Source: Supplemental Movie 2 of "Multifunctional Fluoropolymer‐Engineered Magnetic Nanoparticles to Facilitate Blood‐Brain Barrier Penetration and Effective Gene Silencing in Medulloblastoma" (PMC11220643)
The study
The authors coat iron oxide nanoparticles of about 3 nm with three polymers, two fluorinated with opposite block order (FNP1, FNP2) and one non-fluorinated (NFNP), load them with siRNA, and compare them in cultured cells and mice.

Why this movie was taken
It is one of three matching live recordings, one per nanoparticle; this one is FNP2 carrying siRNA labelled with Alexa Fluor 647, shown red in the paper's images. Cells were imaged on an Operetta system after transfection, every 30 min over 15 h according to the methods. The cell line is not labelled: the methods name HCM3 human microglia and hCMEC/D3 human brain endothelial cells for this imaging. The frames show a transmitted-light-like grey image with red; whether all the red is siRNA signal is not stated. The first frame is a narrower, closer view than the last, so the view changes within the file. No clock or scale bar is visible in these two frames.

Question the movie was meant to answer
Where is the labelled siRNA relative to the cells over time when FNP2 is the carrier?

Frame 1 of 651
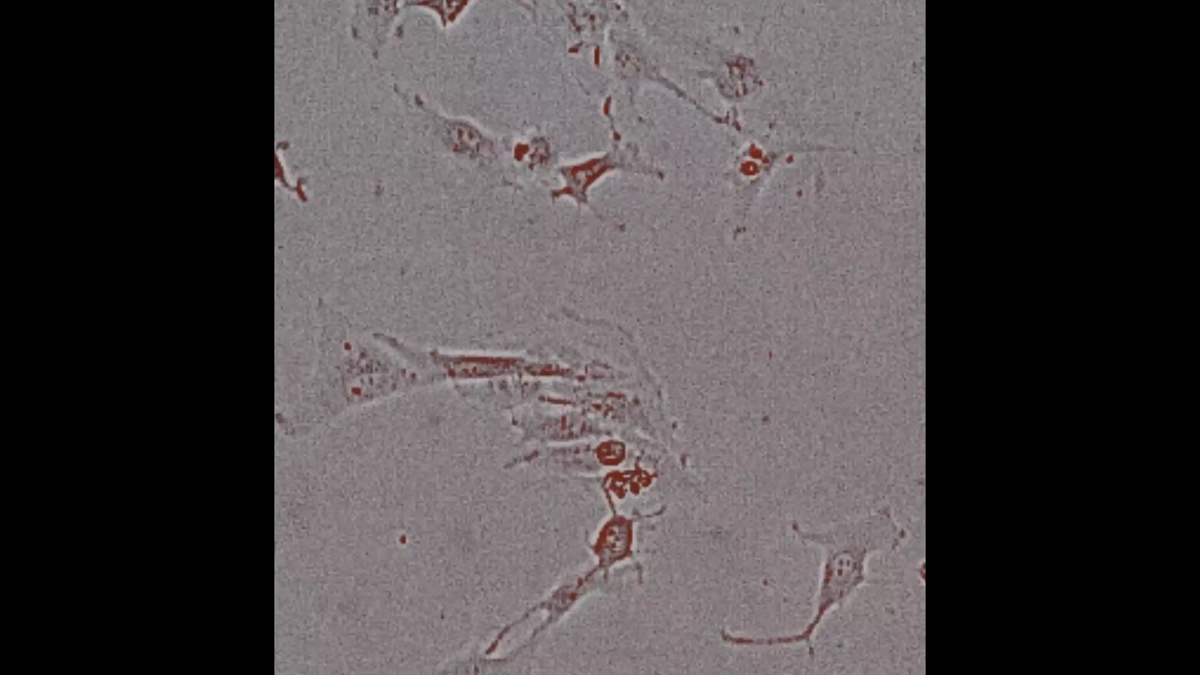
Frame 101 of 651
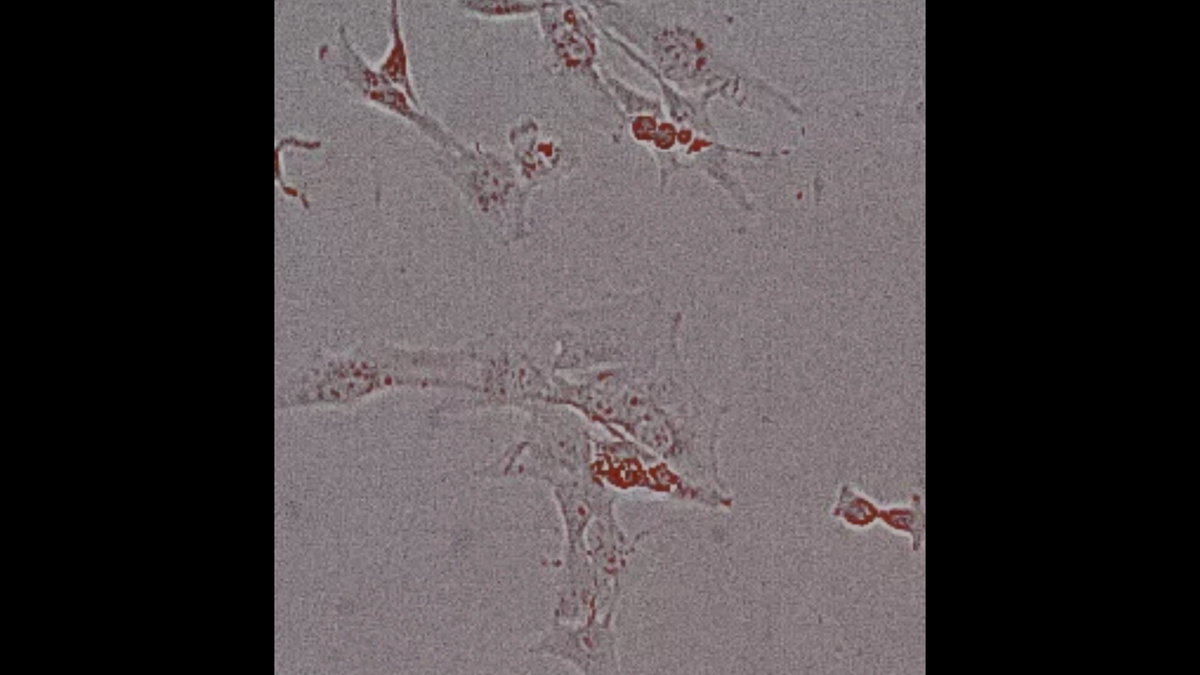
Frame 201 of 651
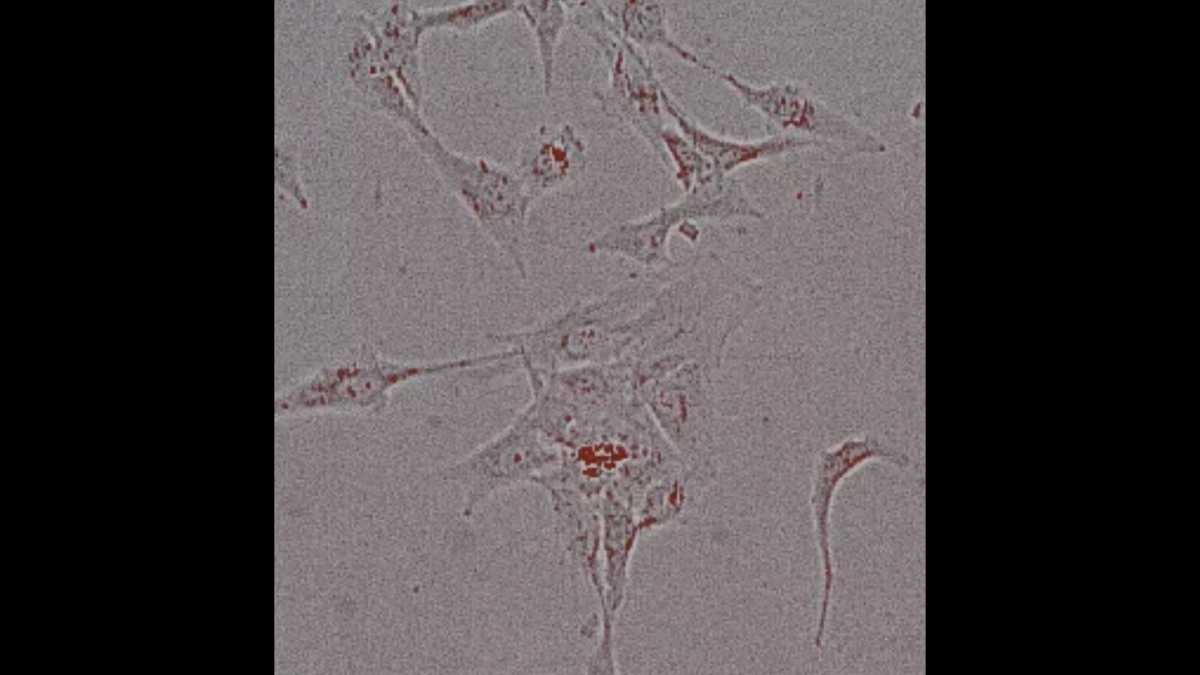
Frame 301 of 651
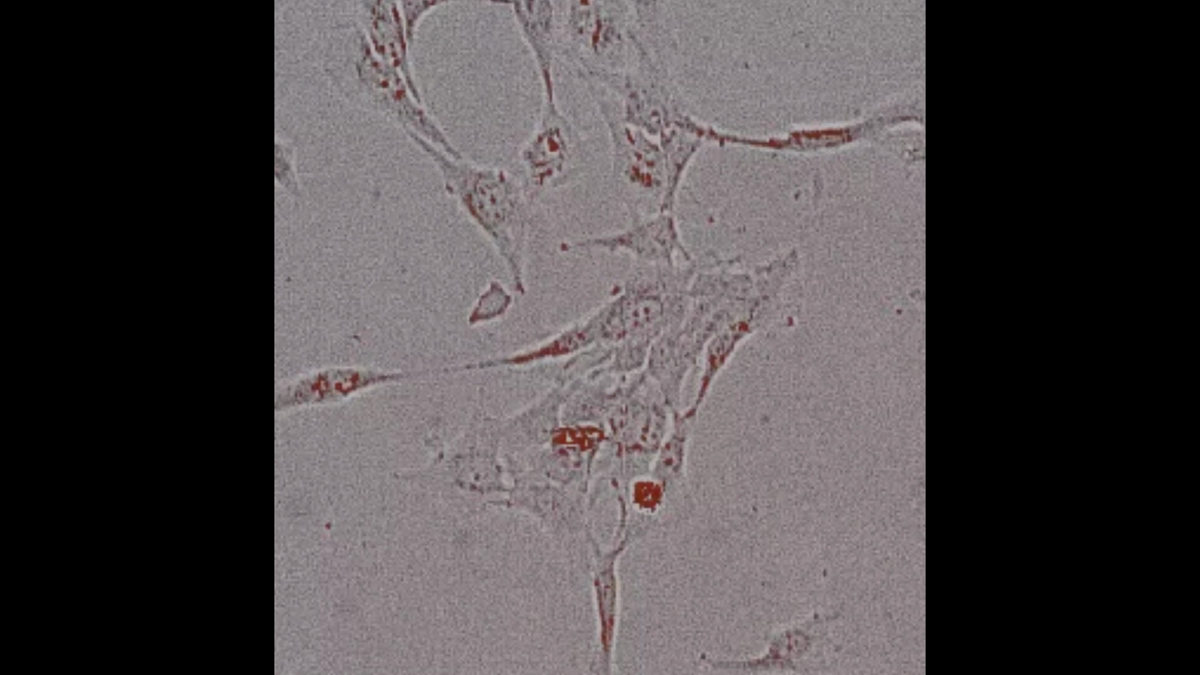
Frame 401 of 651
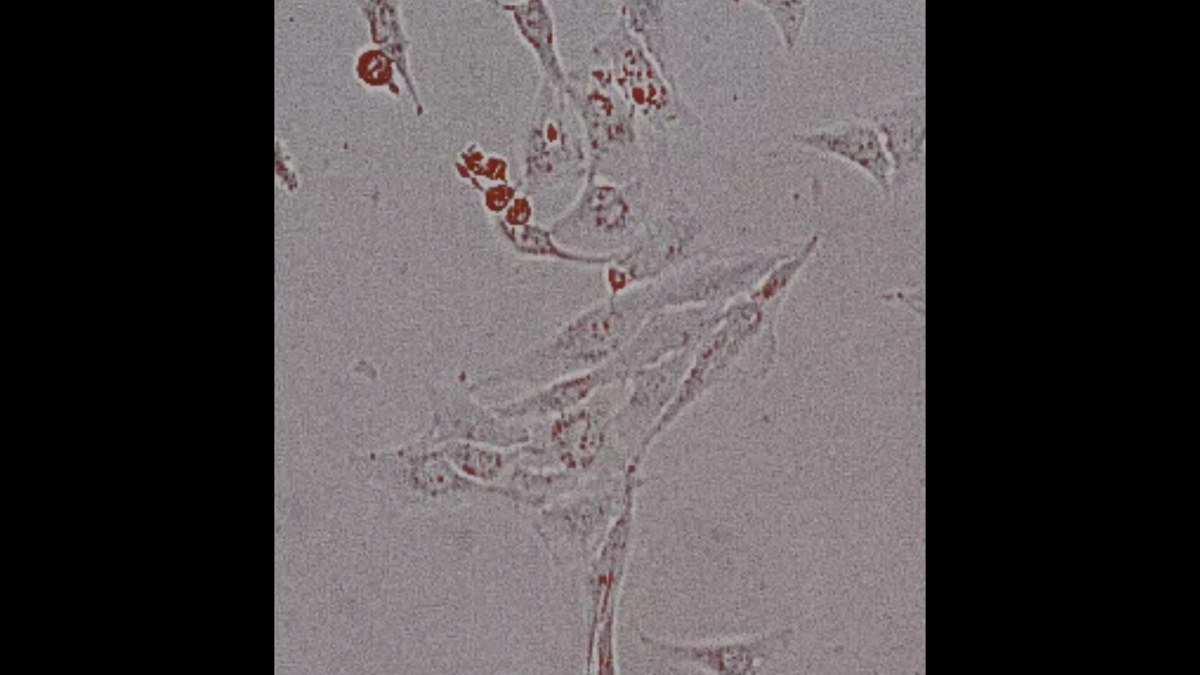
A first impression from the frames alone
No overlay brighter than bare ground builds up with FNP2, whereas it climbs in the FNP1 recording. In the first view, overlay that is not dark stays at 0.1-0.3% of the field over 14 acquisitions. My earlier comparison found it rising to about 7.5% in the FNP1 recording. The two carriers differ in block order, so the position of the fluorinated block could change cell binding, uptake or dye quenching near the iron oxide. Display scaling, dose or start time could produce the same contrast, so a biological cause is only inferred.

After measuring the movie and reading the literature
FNP2 movie shows no siRNA build-up
In one filmed field per carrier, labelled siRNA visibly builds up in cells with FNP1 but not with FNP2, as the paper already reports by flow cytometry, although the movies use different red display scales and part of the FNP2 file is the same footage as the control movie.

What could not be tested comes first. There is one field per carrier, no clock, no raw fluorescence and no shared display scale. The movies can show whether red builds up within each recording, but not why.

With FNP1, bright red spots appear in and around cells and multiply. Cell-covered tiles with clear bright overlay go from 2 of 38 to 59 of 68 by acquisition 14. In the FNP2 view they go from 1 of 33 to 0 of 43. FNP1's cells spread, but the contrast survives per cell area: 0.8 to 12.9% against a flat 0.07-0.41%. It also survives five threshold settings, two of them scaled to each movie. FNP1's late red pasted into the FNP2 view is detected at 30% strength but not at 20%, so weak uptake is not excluded.

Several results go against a simple reading. Red floors and white levels differ between movies. NFNP passes the same absolute test in 25 of 56 tiles at its start, so levels must not be compared between movies. Much of the FNP2 red sits on dark phase structures with a nearly constant floor and no bright puncta, but only 16 of 123 off-cell specks share it, so I cannot say that all of it is display. The movie does not visibly support membrane aggregation, nor rule it out.

The paper already reports the difference: about 30% positive cells for FNP2 against nearly 100% for FNP1 at 4 h, none at 24 h, and no visible FNP2 siRNA beyond the barrier model. Its confocal images do show FNP2 red at 4 h. A late start could therefore explain the empty movie.

Block order as the cause is untested: size and siRNA release differ too. Iron per HCM3 cell is not lower with FNP2, so particles arrive. Dye quenching is possible and untested.

A separate caution matters more. All 18 acquisitions of Movie S3, labelled NFNP, match this FNP2 file's wide second view in order, at r 0.86-0.89 against at most 0.32 for mismatched ones (same position and scale). The files cannot say which label is right; an assembly error is my inference. If the wide view is NFNP, only frames up to about 461 show FNP2; if it is FNP2, S3 is mislabelled. Either way S2 and S3 are not independent.

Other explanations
1. Display scaling makes the contrast, about 10% as the main cause. For: unequal red floor, white level and grey contrast. Against: FNP1 rises and FNP2 does not even when thresholds are scaled to each movie. Per-acquisition rescaling before export cannot be excluded.
2. Different start time, about 20% as a contributor. For: Methods allow 4 or 24 h, and the paper finds no FNP2-positive cells at 24 h. No clock, so untestable.
3. Dye quenching near iron oxide, 10-15% as a contributor. For: at 8 ug/mL heparin about 20% of siRNA is released from FNP2 and 75% from FNP1 (Fig. 2E). Against: NFNP also releases slowly, about 35%, and FNP2 confocal shows red. Untested.
4. More cells in FNP1. Partly true (area 35 to 59%), but the rise persists per cell area.
5. The red in the FNP2 view is membrane siRNA. Not shown: it lies on dark phase structures with a nearly constant floor and no bright puncta. My off-cell check is weak and partly against a pure display floor: only 16 of 123 specks carry red (3 of 39 NFNP, 0 of 13 FNP1). Many may be too pale to reveal the floor, so some real weak signal is possible.

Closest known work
PMC11220643 (opened, the source): same carriers and same contrast; flow in D425 at two times instead of a time course in unlabelled adherent cells. Left as new: only the movie time curve, which changes no conclusion. PMC9146302 (opened at passages): fluorinated PEG-PEI magnetic nanoparticles improve siRNA delivery; same class, reversed block order not seen there. PMC13378471 (opened at passages): head-tail block arrangement changes uptake of single-chain nanoparticles; same general idea, no fluorine or iron oxide in the passages read.

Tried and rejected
S1 footage inside the S2 first view: sampled acquisitions at four scales, best correlation 0.09, rejected. More cells as the sole reason for FNP1's rise: rejected. One lucky threshold: rejected, five pairs tried. Measure too blind: it sees 30% or more of FNP1's signal, not 20%. Comparing absolute overlay between movies: rejected, because NFNP passes at the start. Off-cell specks as proof of a uniform red floor: dropped as weak, 16 of 123. S2's second view as a second FNP2 field: rejected, as it matches S3 acquisition by acquisition, r 0.86-0.89 (18 of 18) against at most 0.32 for different acquisitions.

